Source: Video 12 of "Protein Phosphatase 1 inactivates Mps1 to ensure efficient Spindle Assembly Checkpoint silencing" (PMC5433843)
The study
The authors use Drosophila S2 cells and in vitro assays to ask how the kinase Mps1, an upstream regulator of the spindle assembly checkpoint, is controlled during mitosis, and whether the phosphatase PP1 (PP1-87B in flies) has a part in this.

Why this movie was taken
It belongs to a set filmed in cells depleted of CENP-C, which removes kinetochores, so that non-kinetochore Mps1 can be studied. Here BubR1, a checkpoint protein needed to assemble the mitotic checkpoint complex, is depleted as well. The S2 cells express EGFP-Mps1 K231A/F234A (green), in which two residues of a candidate PP1-docking motif are changed to alanine, under Mps1 regulatory sequences, and mCherry-alpha-tubulin (red, microtubules). Single panel, live spinning disk confocal; each frame is a maximum intensity projection, one every 4 min. The printed clock runs from -4.0 to 40.0 min, with 0 at nuclear envelope breakdown. No scale bar is visible in the frames supplied.

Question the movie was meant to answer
How does mitosis proceed, and how long does it last, in a cell with this Mps1 mutant when both CENP-C and BubR1 are depleted?

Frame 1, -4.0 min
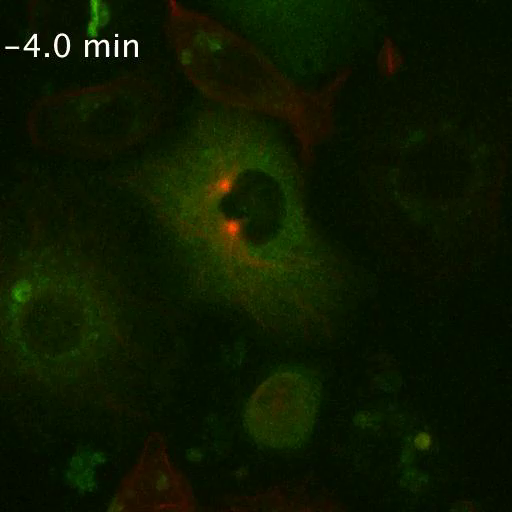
This S2 cell is in late prophase, minutes from entering mitosis. Its two centrosomes have separated and nucleate dense microtubule asters, the two bright mCherry-tubulin foci pressed against the nucleus. The nucleus is dented beside the asters, most clearly at one of them, and a lobe of it bulges out between them, probably because microtubules and motors such as dynein pull or push on its envelope. That envelope is still a working barrier: tubulin and EGFP-Mps1 fill the cytoplasm but are largely kept out of the nucleus, so this Mps1 mutant is mainly cytoplasmic. A modest excess of EGFP-Mps1 sits on both centrosomes; some tubulin cross-talk cannot be excluded.

Normally, Mps1 is recruited to unattached kinetochores. In other systems it phosphorylates KNL1, Bub1 and Mad1 there, which promotes assembly of the mitotic checkpoint complex of Mad2, BubR1, Bub3 and Cdc20 (PMC5268738). The fly KNL1, Spc105R, has diverged considerably (PMC4772808), so the key targets may differ here. The complex restrains APC/C, preserving cyclin B and securin until chromosomes attach. PP1 opposes such phosphorylation, and may also restrain Mps1 itself through the motif mutated here. Removing CENP-C takes away the kinetochore platform, leaving soluble Mps1 as the possible checkpoint source. Removing BubR1 as well asks whether any delay caused by the mutant needs the checkpoint complex: if so, the cell should exit quickly; if not, it should linger. Neither depletion can be verified in this frame.

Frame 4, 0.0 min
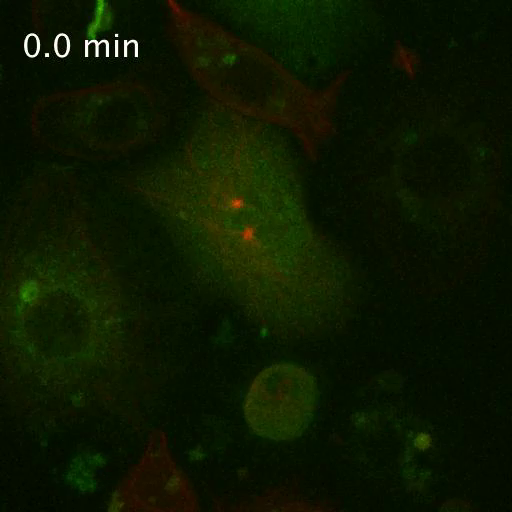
The cell has entered mitosis: its nuclear envelope has lost its barrier function within the last 4 min, so EGFP-Mps1 and soluble tubulin now occupy the space from which they were excluded. In flies this breakdown is known to be partial, with pores dismantled while membrane remnants persist, so mixing shows permeability rather than complete membrane removal. Cdk1-cyclin B probably drives it by phosphorylating pore and lamina proteins.

The two centrosomes have moved inward, into the former nuclear region, and sit somewhat closer together than before. Loss of the nucleus they were pressed against, with new forces between the asters, could explain this; projection may also shorten the apparent gap. No bipolar spindle is visible yet.

Mps1 stays diffuse, without kinetochore-like spots, as expected if CENP-C depletion worked, although weak foci could be lost in this dim signal. The mutant kinase can now reach the chromosomes, and the timing of mitotic exit starts here.

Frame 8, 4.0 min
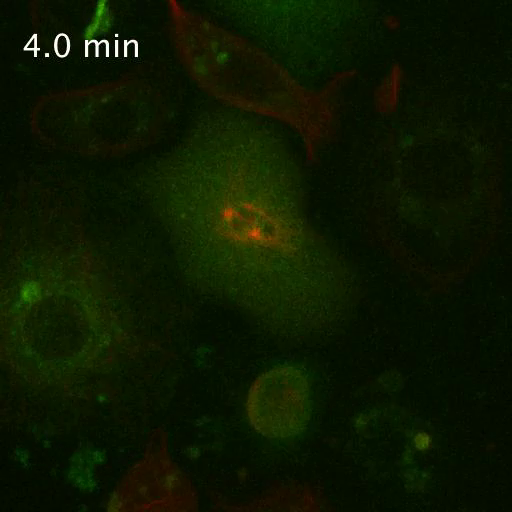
The cell is building its spindle: within 4 min of envelope breakdown, microtubules have gone from two compact asters to a mesh of bundles running between and around the centrosomes. Dark patches within this mesh, low in both tubulin and Mps1, are probably the condensed chromosomes, which are unlabelled. Ran-GTP made near chromatin and augmin-dependent branching are known to drive such growth in S2 cells, and it does not require kinetochores. A tubulin haze fills the same region, in line with reports that fly envelope remnants help concentrate tubulin there, although electron microscopy of S2 cells shows that these membranes become discontinuous as prometaphase proceeds (PMC6003134).

The array is not yet bipolar. The centrosomes are about as far apart as before, although their axis has turned, and bundles extend past one of them, with an extra tubulin focus that could be a minor pole or a bundle crossing.

Mps1 is mostly diffuse, with a slight excess at the two centrosomes and no kinetochore-like spots. At 4 min the cell shows no sign of exit, but this is too early to distinguish a checkpoint delay from ordinary spindle assembly.

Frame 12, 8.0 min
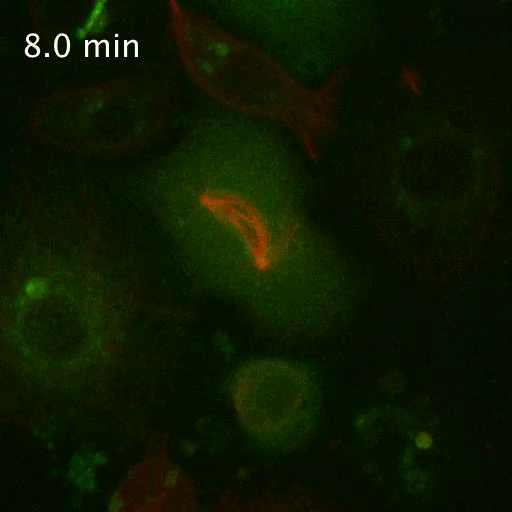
The cell has made its spindle bipolar and lengthened it quickly: in 4 min the two poles have moved from close neighbours inside the mesh to more than twice as far apart, joined by dense, continuous bundles. Kinesin-5 (Klp61F) sliding antiparallel microtubules outward is the probable driver. The extra tubulin focus has not persisted as a third pole, so it was more likely a bundle crossing.

The spindle is long, narrow and bowed, as if it were buckling under outward force, although uneven pulling on the poles could also bend it. One bundle splays from a pole outside the main body, perhaps reaching toward stray chromatin. Without kinetochores, chromosomes cannot form normal kinetochore fibres to resist elongation, which fits this shape.

Because BubR1 loss is known to hasten anaphase, some of this lengthening could already be anaphase-like; without a chromosome label, the two cannot be separated. Mps1 stays diffuse, and there is no midzone or furrow to show exit.

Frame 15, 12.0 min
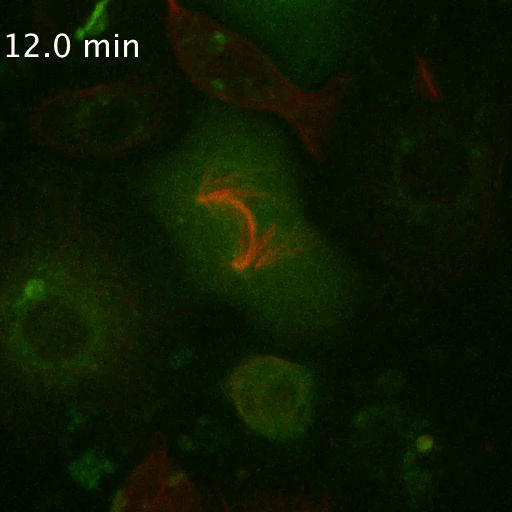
The spindle is collapsing from a mesh into a single tight cable while both poles put out fans of microtubules. The cable bends into a C: the poles are slightly closer in a straight line, yet the path along it is about the same length or a little longer. That favours buckling over shortening, with continued sliding by kinesin-5 or pole rotation as possible drivers, although a projection can hide tilt.

Crosslinkers such as Feo/PRC1 and kinesin-4/6 motors bundle antiparallel microtubules as Cdk1 activity falls, and astral microtubules lengthen in anaphase. The combination therefore suggests the cell may be starting to exit, as expected if BubR1 loss has disabled the checkpoint. Spindle collapse around chromosomes lacking kinetochores could look similar, however.

Fans at both poles make the earlier idea of one bundle reaching stray chromatin less likely. EGFP-Mps1 remains diffuse, and no clear furrow or reformed nucleus confirms exit at 12 min.

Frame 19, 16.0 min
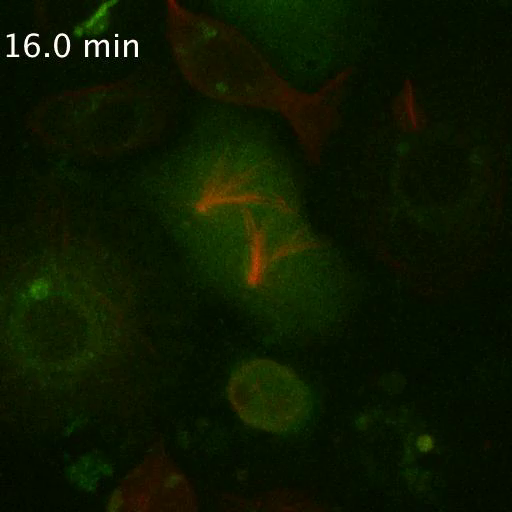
The spindle has lost its dense connection: the curved cable has separated into two half-spindles, each a fairly straight bundle anchored at one pole and fraying at its far end. The break may not be complete, since a thin strand from one half still reaches the flank of the other. The poles are now modestly farther apart. Straightening on separation fits the earlier buckling idea, as if compression had been released. Probably kinesin-5 sliding ran the antiparallel microtubules out of overlap, or crosslinking was too weak to hold them; breakage of the cable, with pulling from the cortex, is also possible.

Bundles from both poles now reach toward the same side of the cell, where its outline is indented. After anaphase onset in S2 cells, centrosomal microtubule tips are known to carry centralspindlin (Pavarotti and RacGAP50C) and to recruit Pebble where they touch the cortex (PMC6398982), so these could be positioning a furrow. However, that shallow indentation was already there in prophase and is, if anything, shallower now than at 12 min.

These changes strengthen the case for anaphase-like exit without proving it. EGFP-Mps1 shows no kinetochore-like spots, and no nucleus has reformed.

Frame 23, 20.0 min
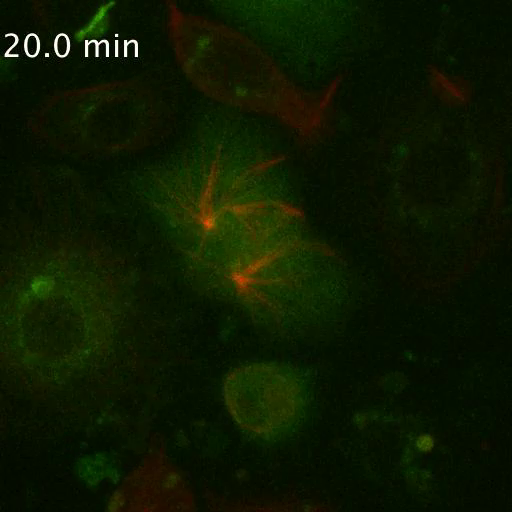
The cell has taken apart its two half-spindles and is building large radial asters in their place. The dense shaft at each pole has given way within 4 min to several long bundles and, around one pole especially, many fine microtubules reaching toward the cell edge. Falling Cdk1 activity is known to favour longer, more stable astral microtubules, so this strengthens the case for mitotic exit, probably telophase-like.

The poles have moved back together, closing about a quarter of their separation, so the spread seen at 16 min was not sustained anaphase B elongation. With no robust bundle bridging them, the poles are probably repositioned by astral pushing or cortical dynein, although tilt could exaggerate the approach.

Bundles again reach the indented side, and some thicken near the cortex. These could carry furrow-inducing Pebble/RacGAP50C, but one thickened bundle lies away from the indentation, and no clear ingression follows. EGFP-Mps1 is still mostly diffuse, with a modest excess at the centres of the asters, most visible at the pole with more fine microtubules; no nucleus has reformed, so exit is likely but unconfirmed.

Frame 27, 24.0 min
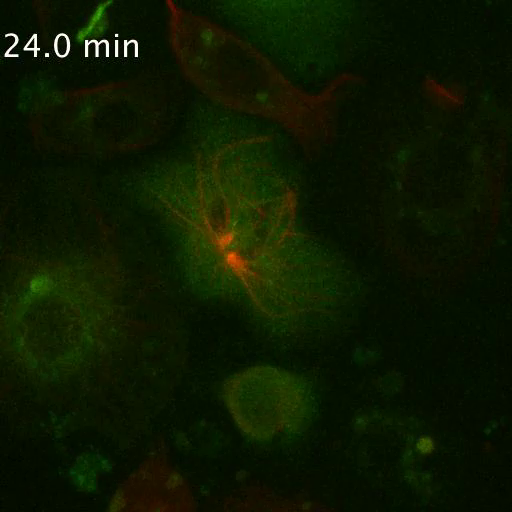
The cell is turning its mitotic array into a sparser, interphase-like one, with long, thin microtubules curving around the cell in place of most straight, thick bundles. The poles have closed about two-thirds of their remaining separation and now almost touch, with denser tubulin at each. With no spindle holding them apart, minus-end motors such as Ncd or dynein could draw the asters together, or microtubules pushing on the cortex could drive them inward.

A sharply bounded oval low in both EGFP-Mps1 and tubulin has appeared beside one pole, with microtubules bending around it, and a less distinct dark patch lies nearer the indented side. These may be small nuclei reforming around chromatin, though compact chromosomes could also exclude both proteins.

A short bundle persists by the indentation, perhaps a midzone-like remnant, but the cell has not divided. Exit by about 24 min now looks likely, as expected if any delay from this mutant needs BubR1; a comparison with BubR1 present is needed to show that.

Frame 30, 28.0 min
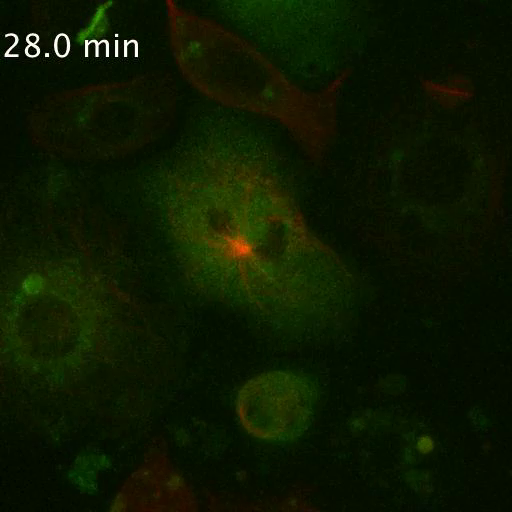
The cell is now rebuilding nuclei, making mitotic exit the best reading. The faint dark patch near the indented side has become a larger, well-bounded compartment low in both EGFP-Mps1 and tubulin, while the oval beside the pole has rounded up. Compact chromosomes should not swell like this. Envelopes resealing around decondensing chromatin would, with restored barriers again keeping this Mps1 mutant mostly cytoplasmic, as in prophase.

The two centrosomes have come together into one tubulin focus between these compartments, although projection could hide a small gap. Most long bundles have gone, leaving a short-armed aster and a hazy network, consistent with interphase-like turnover.

The cell remains undivided: its indentation is still shallow, with a residual bundle along that edge. Because the cell already had this dip in prophase and it has not advanced into a furrow, it is probably just cell shape, with at most weak or abortive contraction added; the cell is probably becoming binucleate. Whether chromosomes segregated equally is unknown. Exit within about 24–28 min argues against a lasting arrest, but BubR1's role still needs the comparison cell.

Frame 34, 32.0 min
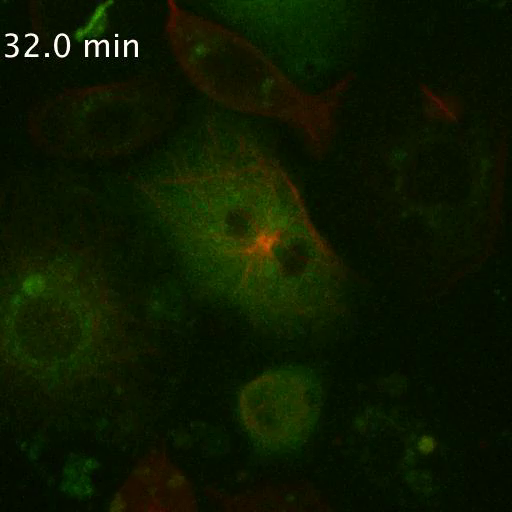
The cell is settling into a binucleate, interphase-like state. Both compartments excluding EGFP-Mps1 and tubulin are more sharply bounded and have become emptier of both proteins, as expected for envelopes restoring their barrier. Neither has grown measurably in these 4 min. The main change is in shape: the one on the indented side has gone from irregular to nearly round. That nucleus remains larger, perhaps because it received more chromatin, which would fit segregation without kinetochores.

The nuclei and the tubulin focus between them have shifted together toward that side while neighbouring cells stayed put, suggesting that microtubules link them and that motors or cortical pushing move them as a unit. The focus is less compact, with several short arms, consistent with centrosomes losing mitotic nucleating material.

The indentation has now flattened out. Long microtubules line the cell edge there and cross the cytoplasm toward an angular corner, probably as the cell re-spreads. The earlier “residual” bundle seems to merge into this edge array, weakening its midzone reading. No furrow has formed, and the checkpoint has not held this cell in mitosis.

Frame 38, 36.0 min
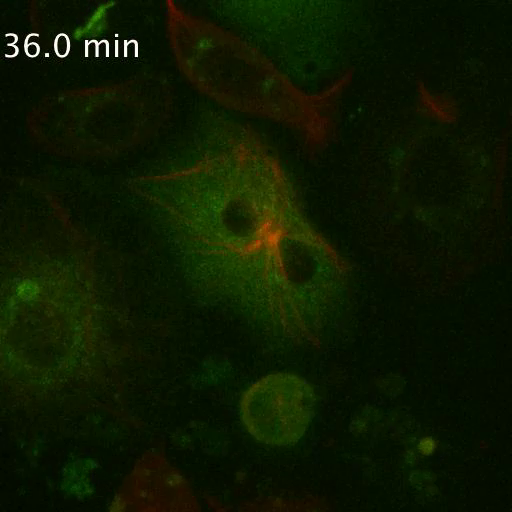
The cell is expanding both nuclei as it moves deeper into interphase. The smaller nucleus has grown most and now nearly matches its partner in width, which weakens my idea that the other received more chromatin; it may simply have started resealing and importing protein earlier. Both exclude EGFP-Mps1 and tubulin more cleanly, so their envelopes are probably working barriers around decondensing chromatin.

The tubulin focus between them has loosened into several short, thick pieces, from which long bundles now reach toward the cell edges. The centrosomes may be separating or losing nucleating material, while motors and crosslinkers still gather microtubules there. One bundle runs along the larger nucleus, which tapers toward the focus, supporting a mechanical link.

Along the formerly indented side the edge array has become patchier, while bundles now line the margin leading to the angular corner, as expected for re-spreading. With no furrow, the cell remains binucleate.

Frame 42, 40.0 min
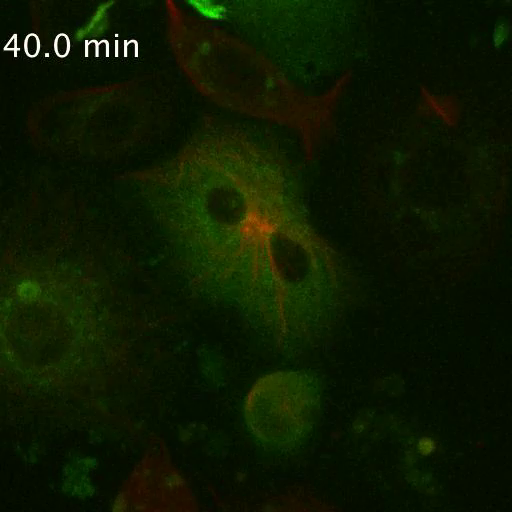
The cell continues into interphase as a binucleate cell, enlarging both nuclei further while replacing many thick microtubule bundles with a finer network. The smaller nucleus gained about a quarter and the larger about a third in projected area within 4 min, as expected for continued import around decondensing chromatin, and both still exclude EGFP-Mps1 and tubulin. Tubulin between the nuclei has spread from a few thick pieces into a looser cluster, the stout bundle extending from it has gone, and the margin bundles have faded, although several straight bundles still radiate from the cluster. The lost bundles were therefore short-lived rather than the stable re-spreading supports I suggested. Reduced centrosomal nucleation and crosslinking could explain this, although a focus change could dim some bundles.

The nuclei and cluster have shifted together, away from the formerly indented side. The larger nucleus is more teardrop-shaped, its narrow end at the cluster and a long bundle along its flank, so microtubules probably pull on or squeeze its envelope.

No furrow formed by the end of the movie. Non-kinetochore Mps1 mutant did not sustain mitotic arrest here: exit-like changes began around 12–16 min, and nuclei were rebuilding by 24–28 min. In the companion movie of a CENP-C-depleted cell with the same mutant but not depleted of BubR1, a spindle persists for about two hours. That supports a mutant-induced delay that needs BubR1, but one cell of each cannot prove it.

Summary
The spindle assembly checkpoint delays anaphase by building an APC/C inhibitor that contains BubR1. Mps1 normally promotes its assembly at unattached kinetochores. Here kinetochores and BubR1 were targeted together, so the cell should have little means of holding mitosis.

At -4 min, two asters dented an intact nucleus that excluded the Mps1 mutant. At 0 min the nuclear barrier failed and Mps1 mixed throughout the cell. Microtubules formed a mesh by 4 min and a long, bowed bipolar spindle by 8 min. The spindle narrowed to a cable at 12 min and separated into half-spindles, with at most a thin strand between them, at 16 min. By 20 min large asters had replaced these, as expected if Cdk1 activity was falling. The poles then came together, and two compartments excluding Mps1 and tubulin appeared around 24 min, were clearly bounded by 28 min and grew strongly from 32 to 40 min, most simply as nuclei reforming. No furrow formed: the one shallow dip in the outline was already there in prophase. By 40 min the cell was binucleate with an interphase-like microtubule network. Mps1 never formed clear kinetochore-like spots; it was mostly diffuse, with a modest excess at the centrosomes.

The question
The cell passed through mitosis without lasting arrest and exited without dividing. Exit-like changes began about 12–16 min after envelope breakdown, and nuclei were reforming by 24–28 min. The frames at 16 and 20 min show the spindle giving way to asters; those at 28 and 40 min show the nuclei. Anaphase onset cannot be timed exactly, because chromosomes and cyclin B are unlabelled and frames are 4 min apart.

The paper's companion movies give the comparison. A CENP-C-depleted cell with the same mutant but not depleted of BubR1 (Video 11) kept a spindle until about 120 min, with nuclei appearing at about 132 min. A CENP-C-depleted cell with wild-type Mps1 (Video 10) reached an anaphase-like array at about 24–28 min and nuclei at about 32–40 min. This cell exited about 100 min sooner than the first and somewhat sooner than the second, as expected if the mutant delays exit only through the BubR1-containing checkpoint. With one cell per condition, and the Video 11 cell multipolar, the mechanism still needs many cells and confirmed depletions.

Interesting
1. The spindle bowed (8–12 min), then parted into half-spindles (16 min). Sliding without kinetochore fibres to resist it may have buckled the spindle and exhausted its overlap. Losing kinetochores cannot be the whole cause: the Video 10 cell kept a broad, unbowed spindle for about 20 min, whereas a cell with the T490A version of the mutant (Video 13), which also leaves mitosis early, bowed at 4–8 min. Early anaphase-like sliding is therefore a good candidate. I am confident of the sequence, unsure of the cause. Labelling Feo, cyclin B and chromosomes, depleting Klp61F, or cutting the cable by laser would test this.

2. Bundles thickened near the cortex at 20 min, yet no furrow formed. Midzone proteins may have reached the cortex without forming one stable equatorial zone. Failure to divide is not special to this double depletion: the cells in Videos 8, 10 and 11 also ended with two or more nuclei in one cell, whereas the BubR1-depleted cell with kinetochores in Video 9 divided. Adhesion alone is a weak explanation, since S2 cells flattened on concanavalin A usually start and ingress furrows (PMC6398982). The failure is clear, its cause is not. Imaging Pavarotti, RacGAP50C and myosin would help.

3. The poles converged after 16 min, and the new nuclei later moved with the tubulin cluster, one becoming teardrop-shaped by 40 min. Dynein, Ncd or a microtubule link to the envelope could act here. I am fairly confident of coupling, not of the motor. Label centrosomes and lamin, then deplete each motor or cut the link.

